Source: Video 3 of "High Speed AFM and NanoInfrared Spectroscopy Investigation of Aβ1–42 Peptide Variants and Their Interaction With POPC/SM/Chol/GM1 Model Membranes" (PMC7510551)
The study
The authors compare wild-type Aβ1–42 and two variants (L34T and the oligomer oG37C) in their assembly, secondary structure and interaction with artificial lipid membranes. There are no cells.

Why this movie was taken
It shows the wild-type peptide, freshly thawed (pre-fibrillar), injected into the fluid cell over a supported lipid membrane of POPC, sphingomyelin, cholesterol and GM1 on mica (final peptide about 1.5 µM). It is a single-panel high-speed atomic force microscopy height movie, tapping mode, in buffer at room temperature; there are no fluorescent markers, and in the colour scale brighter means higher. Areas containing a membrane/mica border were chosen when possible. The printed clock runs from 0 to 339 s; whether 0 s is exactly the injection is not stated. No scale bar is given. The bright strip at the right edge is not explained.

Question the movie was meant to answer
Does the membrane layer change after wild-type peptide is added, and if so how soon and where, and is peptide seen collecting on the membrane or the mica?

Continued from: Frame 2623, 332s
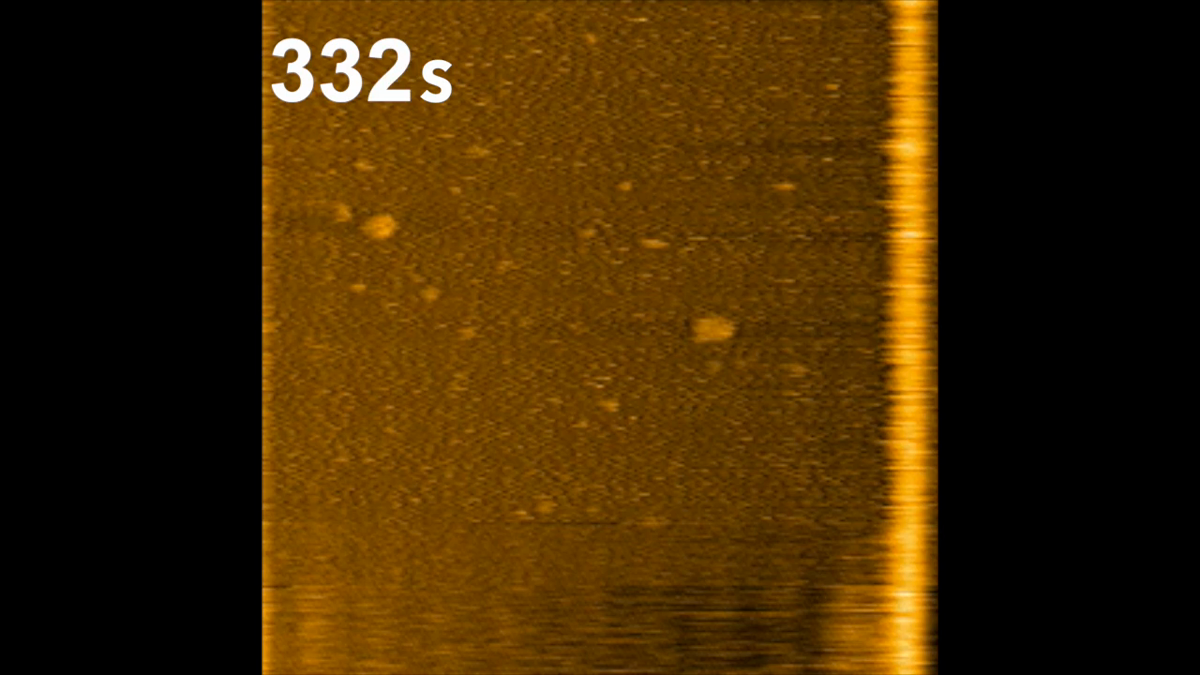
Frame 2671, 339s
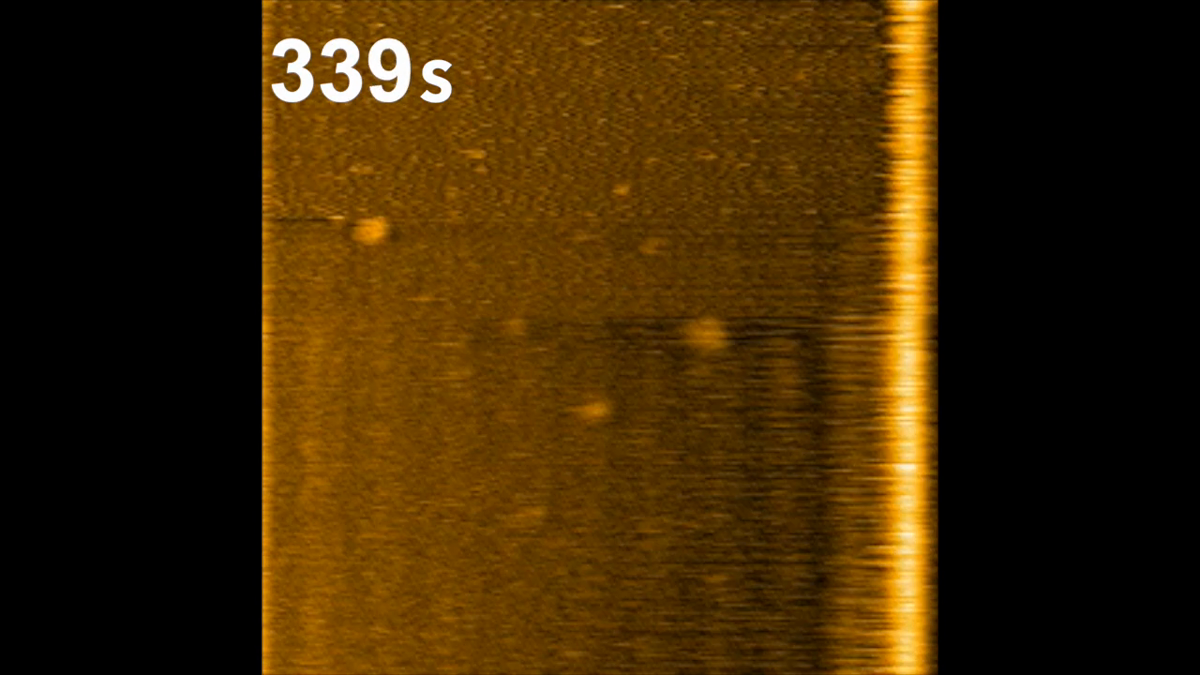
The membrane does not return before the movie ends, and the last deposits stay fixed on the presumed mica. Only two new scans appear, at 336 s and 339 s. The head's speck and the mound on the strip's old site keep their spacing while drifting slightly together, so residual lipid, perhaps with peptide, is still held to the surface. Many smaller spots fade as soft, streaky tracking takes over more of each scan, so desorption cannot be inferred for them. One toward the middle persists and looks broader only in the softened region. The spot that appeared at 329 s is still there at 336 s but is not found at 339 s. It was therefore probably real material held only briefly, although poorer tracking could also hide it.

Across the movie, the sheet opens by 15 s and retreats from its edges, with little left in view by 250 s. Aβ could have stripped lipid, but tapping or injection flow could have contributed, and this movie alone cannot separate them. The clearest sign of material collecting is the mound that formed on the strip's remnant between about 275 and 287 s, and its composition is unknown. Neither fibrils nor a peptide layer becomes visible, though monomers or thin films could escape detection.

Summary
The membrane is a sheet of mobile lipids held together by their tails' avoidance of water, so its free edges are its weak points. At 0 s it is nearly continuous, with one smooth border on presumed mica. The border creeps back until 12 s, and by 15 s a large gap reaches a small mound. Tracking then fails, with no record from 22 to 24 s. From 34 to 76 s the edges retreat unevenly, with one brief re-advance at 43 s, and become scalloped, probably through local pinning. Two gaps thin the bridge between them, which snaps on one side by 113 s. The remaining tongue's head pauses from about 165 to 183 s, separates from its base by 208 s, and is reduced with the strip to specks and a short remnant by 250 s. A larger mound then appears on the strip's remnant between about 275 and 287 s and slowly shrinks. Other sparse deposits stay fixed to 339 s. Lipid probably leaves for solution, because no sheet re-forms. Aβ may be extracting it, but tapping or injection flow could contribute. View shifts around 55–69 s and from about 83 s brought in existing gaps, which are not counted as loss.

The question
The movie answers partly. The membrane clearly changes: compare the near-intact sheet at 0 s, the opening at 15 s, the retreating edges at 76 and 119 s, the shrinking tongue at 183–226 s and the remnants at 250 s. Loss occurs mainly at borders, although the first large opening may have started at the mound. This fits other work in which Aβ oligomers attack the edges of supported membranes like a detergent while monomers do little (PMC10953358). The delay after peptide addition is uncertain. In the study's L34T movie a lost scan is captioned as the injection; if the break here after 15 s is the same event, the first opening came before the peptide. In that L34T movie a border is still in view at 3044 s of scanning, and in another movie, of unidentified condition, a border holds for about 1000 s, so tapping need not strip a membrane. Force and scan size may differ, so this is not a matched control. Peptide collection is not demonstrated. Spots recur on the exposed floor from about 67 s, and most of the later ones are old deposits seen more clearly. The mound at 287 s is the best candidate for collected material, but it could be lipid or debris. No fibrils, peptide layer or rim at the membrane edge appears.

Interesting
First, the large gap reaches the mound by 15 s, and the mound is gone by 34 s while its fainter neighbour remains. The mound could mark a weak spot, perhaps a peptide aggregate, or simply catch the tip. Confidence is low, from one event caught mid-scan. Imaging many mounds with and without Aβ, at several tapping forces, would test this.

Second, the detached head loses about half its area from 214 to 226 s and then splits, instead of rounding up at constant area. This suggests lipid loss through edges, which would consume small pieces fastest. Confidence is good for loss, low for its cause. Measuring area against edge length, with labelled lipid and unscanned areas as controls, could separate extraction from tapping.

Third, the strip's remnant almost vanishes by 275 s, yet a mound about twice the volume of the head's speck stands there by 290 s. Pinned lipid could have captured a lipid–peptide aggregate, or the tip could have dropped debris during poor tracking. Confidence is good that it grew, low for what it is. Nano-infrared spectra or labelled Aβ and GM1 could identify it.

